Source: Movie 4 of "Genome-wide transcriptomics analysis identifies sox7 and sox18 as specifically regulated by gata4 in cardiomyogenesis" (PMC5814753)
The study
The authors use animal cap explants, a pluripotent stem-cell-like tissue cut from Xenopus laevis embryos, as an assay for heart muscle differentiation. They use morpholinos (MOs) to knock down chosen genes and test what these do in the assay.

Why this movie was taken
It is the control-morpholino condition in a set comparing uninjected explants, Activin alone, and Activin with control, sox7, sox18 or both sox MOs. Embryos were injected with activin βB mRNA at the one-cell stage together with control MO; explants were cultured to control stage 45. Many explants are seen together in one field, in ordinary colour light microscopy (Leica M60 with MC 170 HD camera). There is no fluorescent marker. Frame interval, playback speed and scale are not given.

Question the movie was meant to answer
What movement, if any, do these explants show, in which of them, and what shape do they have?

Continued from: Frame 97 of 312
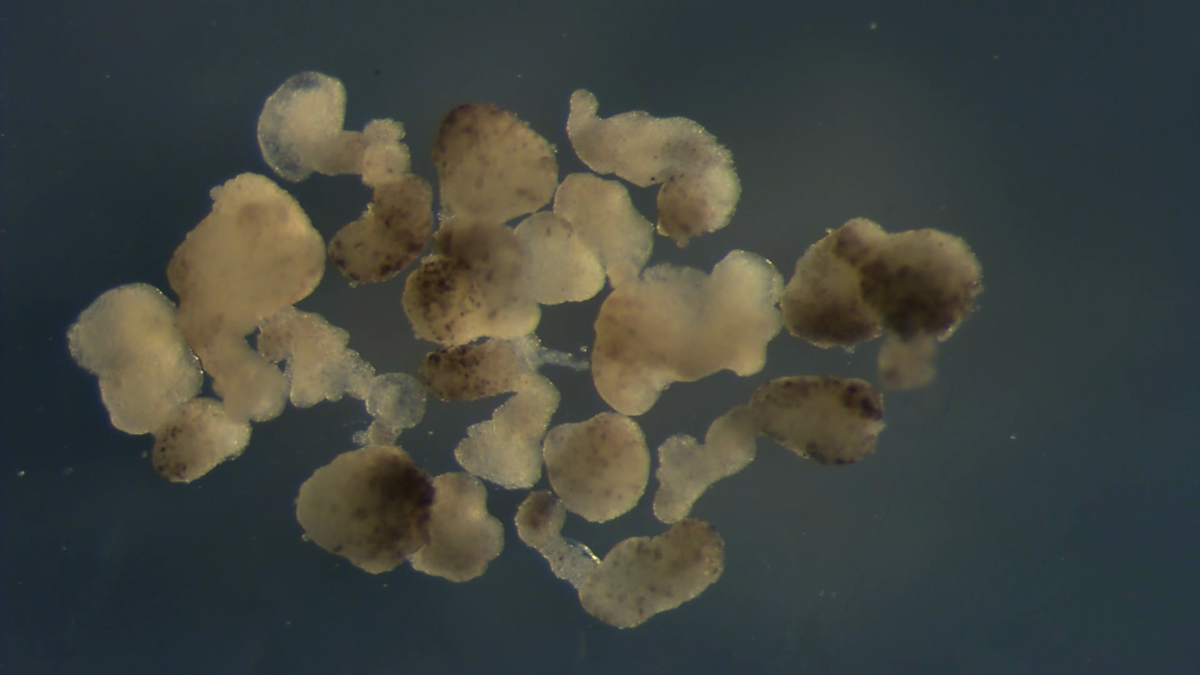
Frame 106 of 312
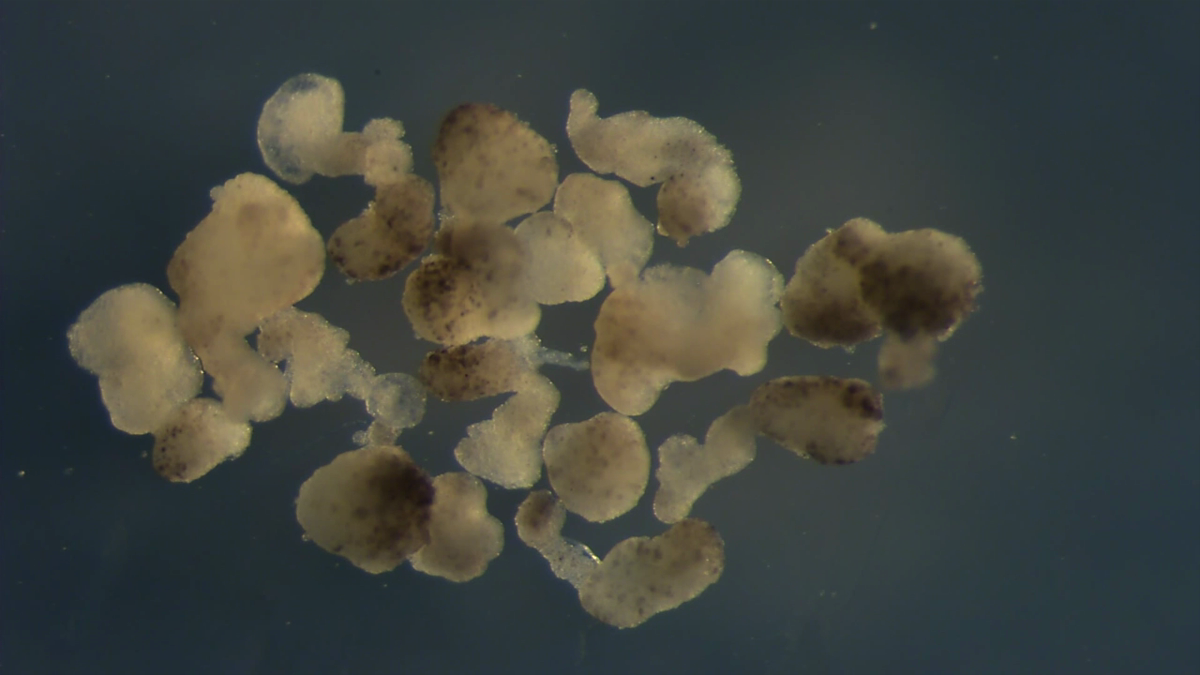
The jointed explant contracts again at the same neck. It is still until about frame 102, then its vesicle swings toward the pigmented lobe, the lobe's far end lifts to meet it and the neck bows outward, with more than half of the stroke done by frame 106. The previous bend began near frame 34, so the interval is about 69 frames. The same parts move by the same amounts, which makes muscle inside the joint much more likely than ciliary rocking.

Muscle cells shortening along the inner side of the joint would draw its ends together, and the compliant vesicle shows the pull well. Quick shortening after a long rest fits a slow pacemaker firing again.

The small pigmented explant has just relaxed, and the narrow-tipped one is at rest. Three explants have therefore contracted twice, and their intervals of about 61, 69 and 77 frames differ. Independent pacemakers in tissues with no electrical link would behave this way; a common disturbance would not.

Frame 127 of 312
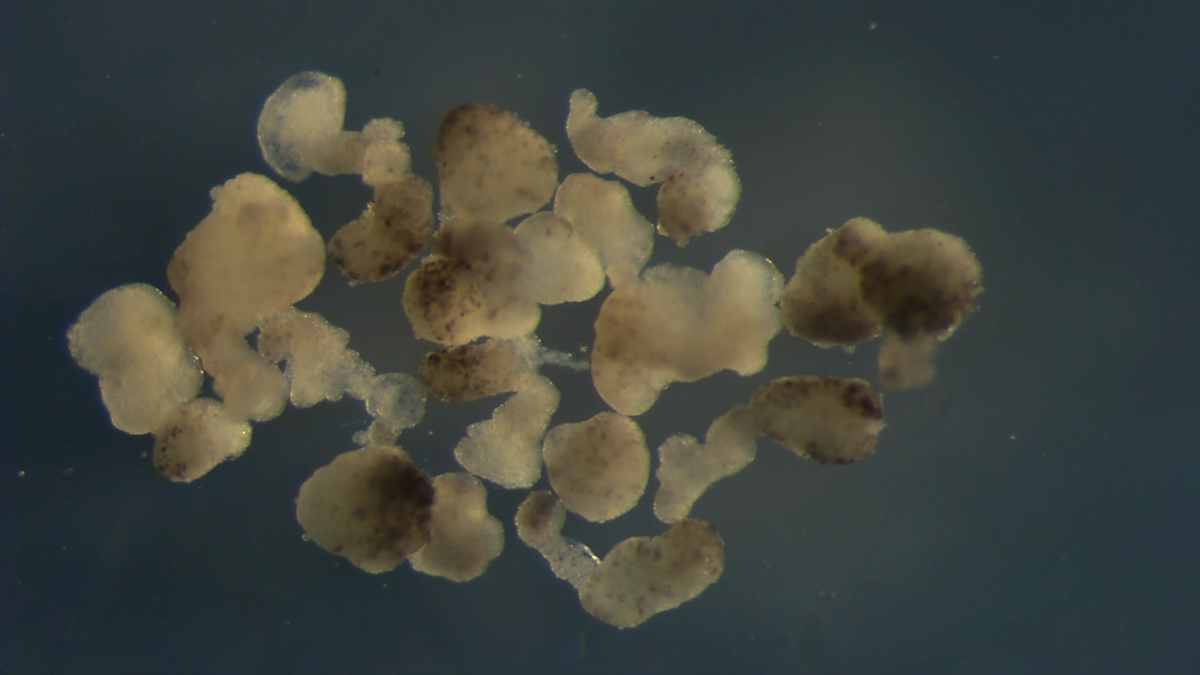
The jointed explant completes its second contraction. It is most bent near frame 113, is half unbent by about 120, and by 127 the vesicle and neck are back at rest. The stroke takes about ten frames to build and a little longer to release, with only a brief peak between. That smooth rise and fall is what one calcium pulse in coupled muscle cells would give, sarcomeres shortening while calcium is high and soft tissue recoiling as it is cleared. It matches the first cycle closely, so two complete cycles are now visible here.

The necked explant with the pigmented body makes another small shift, peaking near frame 117, about 39 frames after the previous one. It recurs much faster than the jointed piece, so even this faint movement has its own rhythm.

The narrow-tipped and the small pigmented explants rest throughout. Regular spacing in separate pieces favours cardiomyocytes over sporadic skeletal-type twitches, although no marker identifies the cells.

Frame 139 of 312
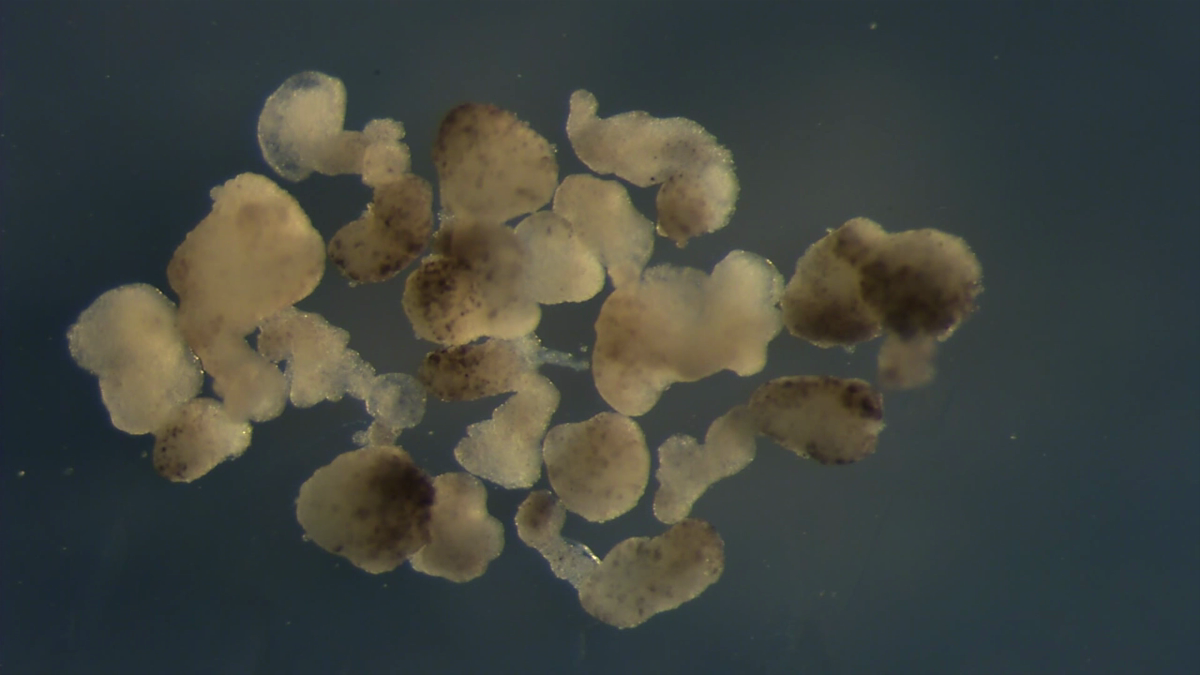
The pale explant wedged above the large lobed one contracts for the second time. From about frame 130 its pointed end is drawn up and away from the contact while its other side moves in, and by frame 139 it has nearly reached its peak, about 93 frames after the first stroke. The opposite motions of its two sides mean that it is changing shape and is not simply pushed. Muscle within it probably shortens and then rests for longer than in the other explants.

The large lobed pale explant moves inward at its lower lobe in the same interval. The two touch, so one may pull on the other, or excitation may pass between them if their cells have joined through gap junctions.

The curved, narrow-tipped explant just begins its third contraction at the end of the interval, about on time. The jointed explant rests after its release, which is the expected phase and no sign that its muscle has failed.

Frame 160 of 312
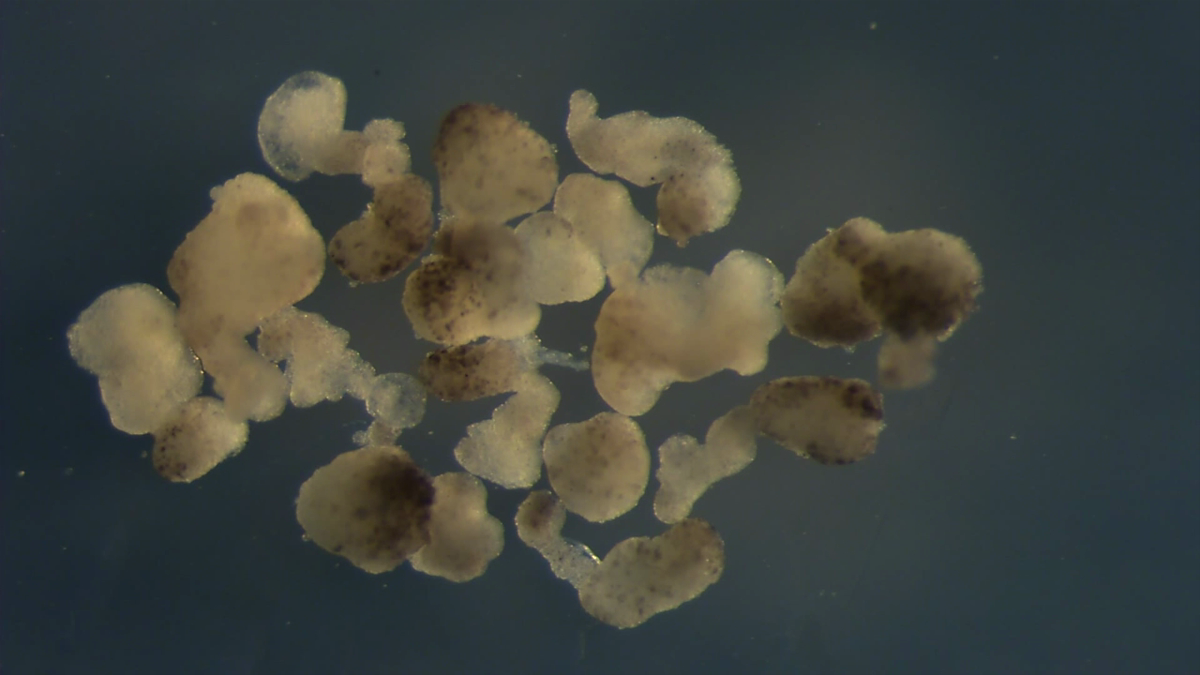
Three explants pass through different phases of their beats. The curved, narrow-tipped explant reaches its third peak near frame 147 and has mostly relaxed by 160, about 66 frames after its second peak. Its tip and pigmented lobe close on each other and part again as before. The pale wedged explant relaxes over the same time, with its pointed end back on its neighbour by the mid 150s.

The small pigmented explant then contracts a third time. Its free end holds still until about frame 155 and is drawn most of the way in by 160, about 76 frames after the last time, while the far pigmented end and the pale neighbours move much less. The necked explant shifts again, peaking near frame 157.

Repeating intervals that differ between explants argue for pacemaker-driven muscle in each, with calcium rising and falling at its own pace. The jointed explant is still throughout, so the dish has not been jolted.

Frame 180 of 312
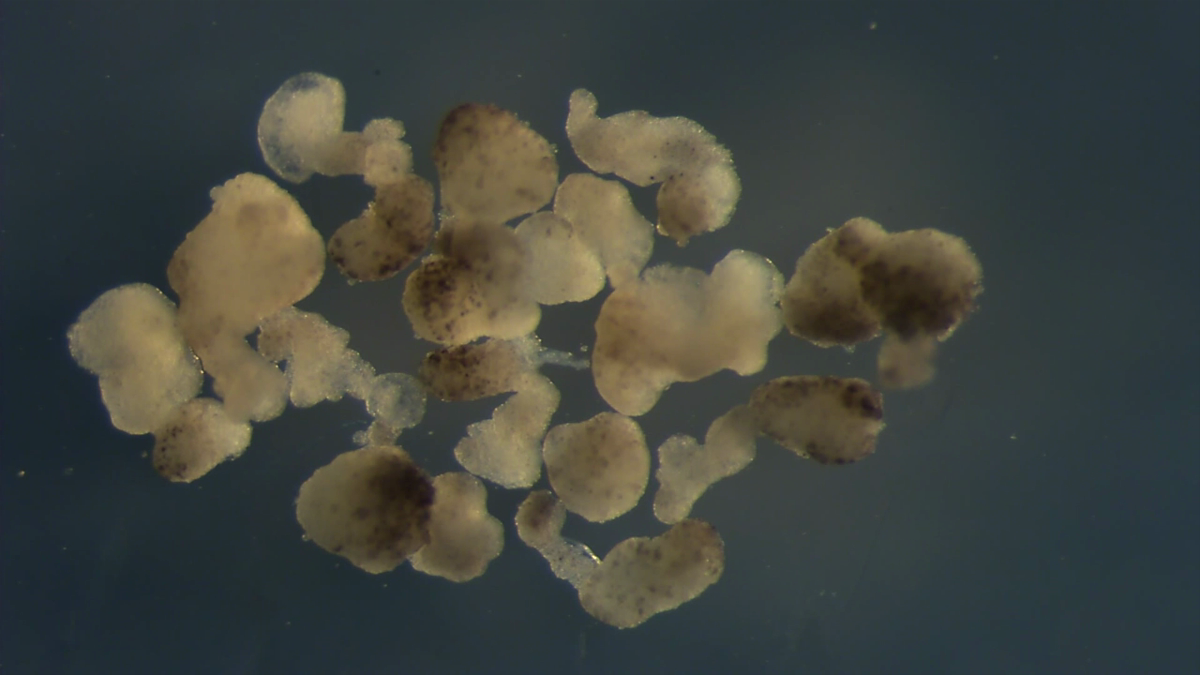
The jointed explant begins its third contraction. It is still until about frame 177, then the vesicle swings toward the pigmented lobe and the neck bows outward, with some 40% of the stroke done by frame 180. Its contractions began near frames 34, 103 and 178, about 69 and 75 frames apart. Such steady spacing fits cardiomyocytes driven by a pacemaker, with calcium rising and sarcomeres shortening each cycle, better than sporadic skeletal-type twitching.

The small pigmented explant peaks near frame 165 and has relaxed by the late 170s, completing its third cycle. The two pieces keep different intervals, as expected if they have no electrical link.

The large lobed pale explant also starts to draw in from about frame 170, while the pale wedged piece touching it stays at rest, so the large one seems to contract by itself. Heart muscle is the best explanation for these pulses, although the movie contains no cardiac marker.

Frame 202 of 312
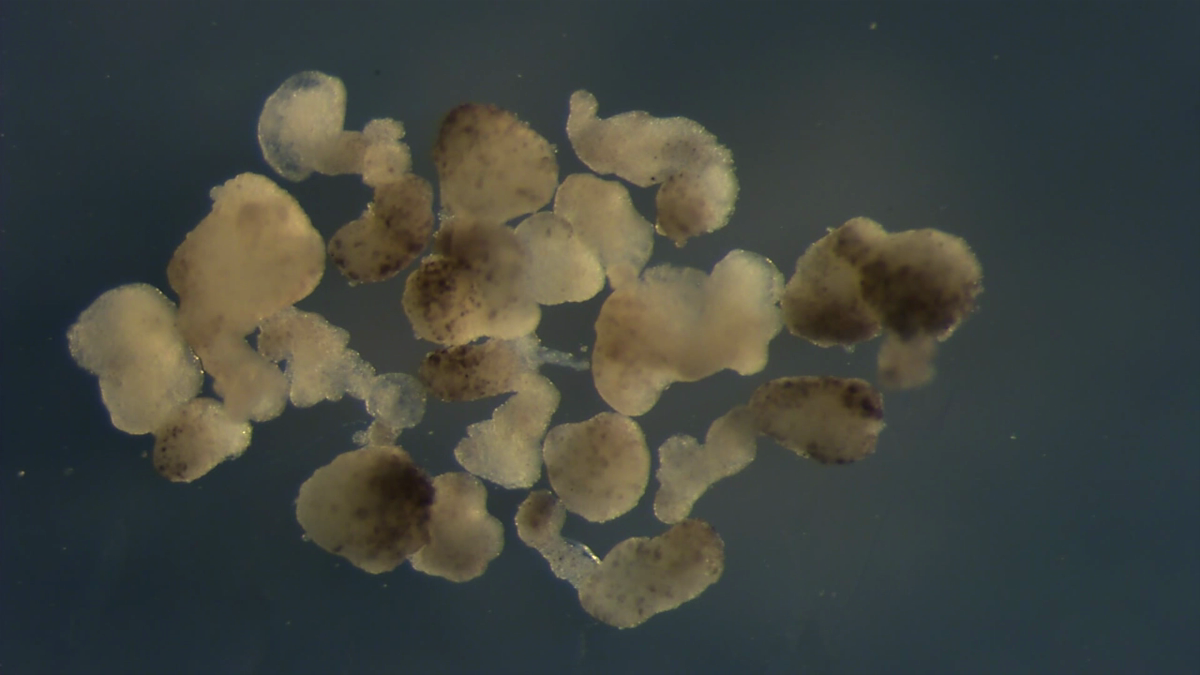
The jointed explant completes its third contraction. It is most bent near frame 188, half unbent by about 195 and back at rest by 202. Its vesicle swings back, the neck moves inward again and the far end of the pigmented lobe drops away. The three cycles are nearly the same size, so the muscle is not visibly tiring, as expected of tissue that reloads its calcium stores between beats.

The large lobed pale explant reaches a small peak of its own near frame 185, about 43 frames after the last, with the pale wedged piece beside it still at rest. Large, thick, probably yolky explants may hide much of the force that their muscle makes. The necked explant peaks again near frame 198.

The curved, narrow-tipped explant starts its fourth contraction just before frame 202, about on time. Each piece keeps its own schedule, so neither a repeated stretch of footage nor a shared disturbance explains the movement.

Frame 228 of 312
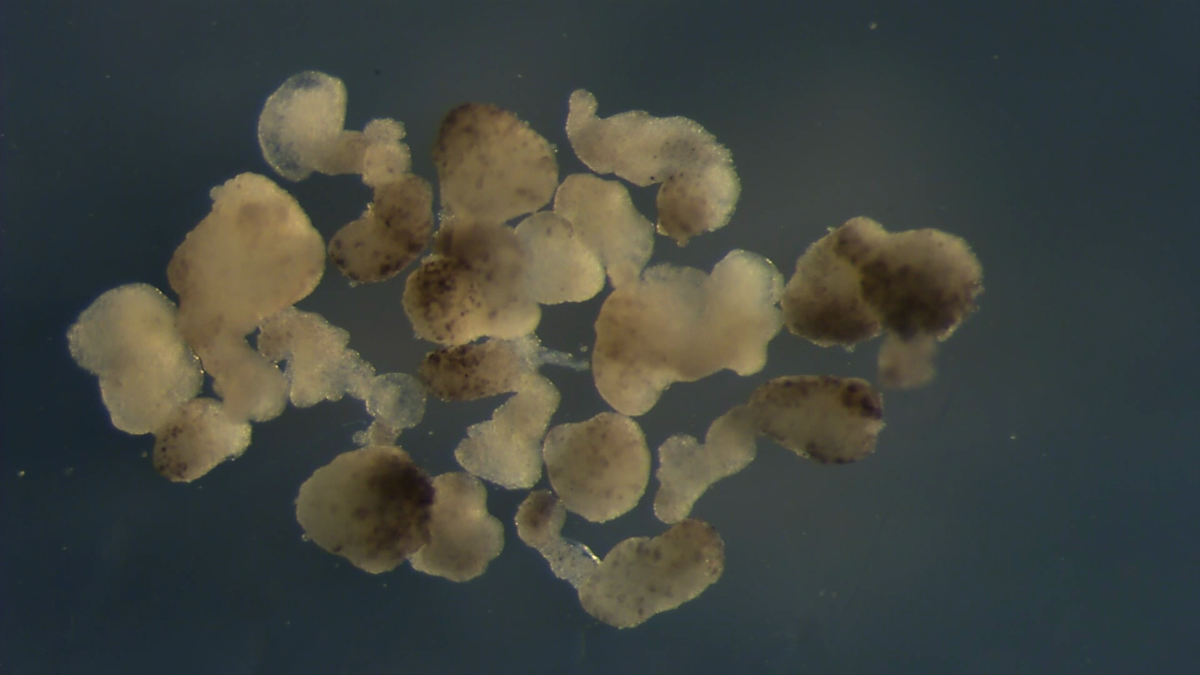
The curved, narrow-tipped explant completes its fourth contraction, tightest near frame 208, half released by 214 and nearly at rest by 220. Its tip and pigmented lobe close together and then part, as in every earlier cycle. Peaks near 20, 81, 147 and 208 are 61 to 66 frames apart, a regularity that fits muscle paced from within and not ciliary rocking.

Two pale explants contract later in the interval. The small lobed piece at the centre draws inward slowly from about frame 215 and stays drawn in at 228, its first clear stroke since the one near frame 86. The wedged piece starts its third stroke near frame 226, about 96 frames after the last. The large lobed explant also draws in, at a faster pace of some 45 frames per cycle.

The jointed explant rests, and the small pigmented one has not yet moved. Beating is thus spread over several pieces with very different rates, as expected if each forms its own patch of heart muscle.

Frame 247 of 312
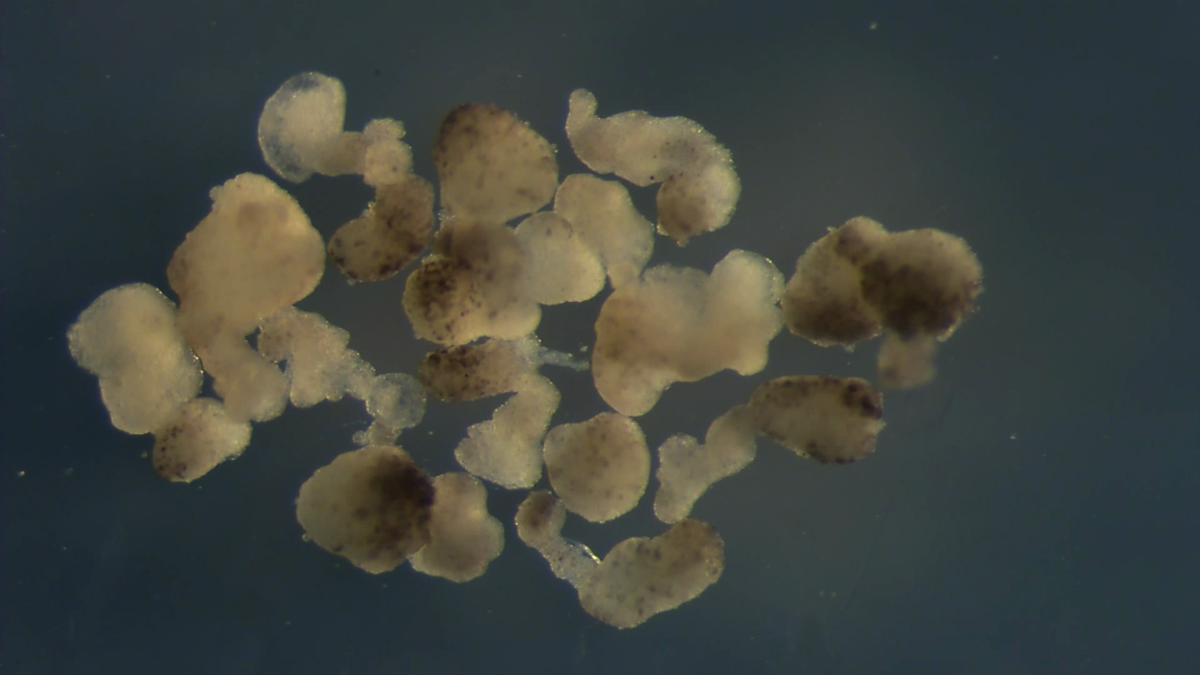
The small pigmented explant contracts a fourth time, on schedule. Its free end starts to draw in near frame 230, is furthest in at about 238 and is more than half way out by 247. Peaks near frames 12, 89, 165 and 238 are 73 to 77 frames apart, and the strokes have nearly equal size. Such a steady interval fits a pacemaker and pulses of calcium in cardiomyocytes better than chance twitching or rocking.

The jointed explant begins its fourth contraction close to frame 245, about 68 frames after the third, and the vesicle is already swinging in at 247. The pale wedged explant reaches its third peak near 239 and is relaxing by 247. The small pale central piece is also beginning to let go.

The narrow-tipped explant rests. The jointed and small pigmented pieces keep different intervals, so their phases slide past each other, as two unlinked oscillators would do.

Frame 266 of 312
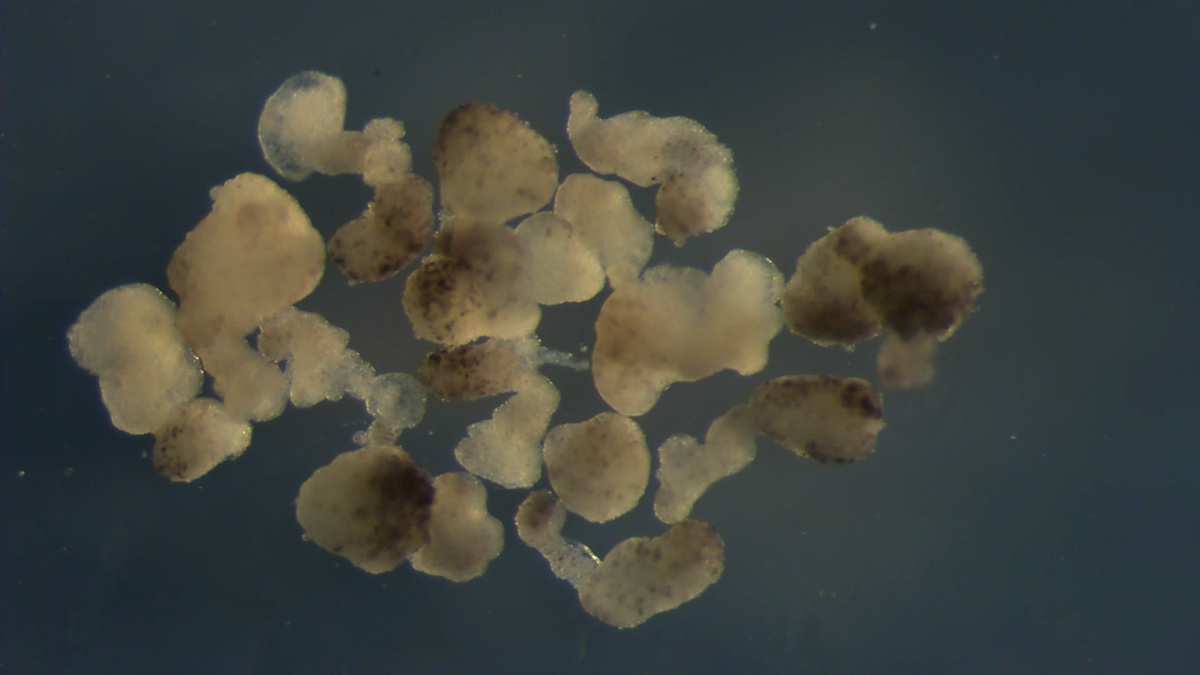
The jointed explant completes nearly all of its fourth contraction. It is most bent near frame 256, half unbent by about 262 and almost at rest by 266. Peaks near 43, 113, 188 and 256 are 68 to 75 frames apart, so contraction and relaxation both recur at a steady pace, as in muscle that shortens while calcium is high and recoils as it is cleared.

The curved, narrow-tipped explant starts its fifth contraction near frame 262, and its tip and pigmented lobe are well on the way together by 266. Its interval stays near 63 frames. At its start the jointed piece has not quite relaxed, so the two briefly overlap, whereas they were clearly apart earlier in the movie. Different periods would cause this change, and it argues against any common drive.

The small pigmented explant and the pale wedged one are at rest, and the small pale central piece has nearly finished its slow release.

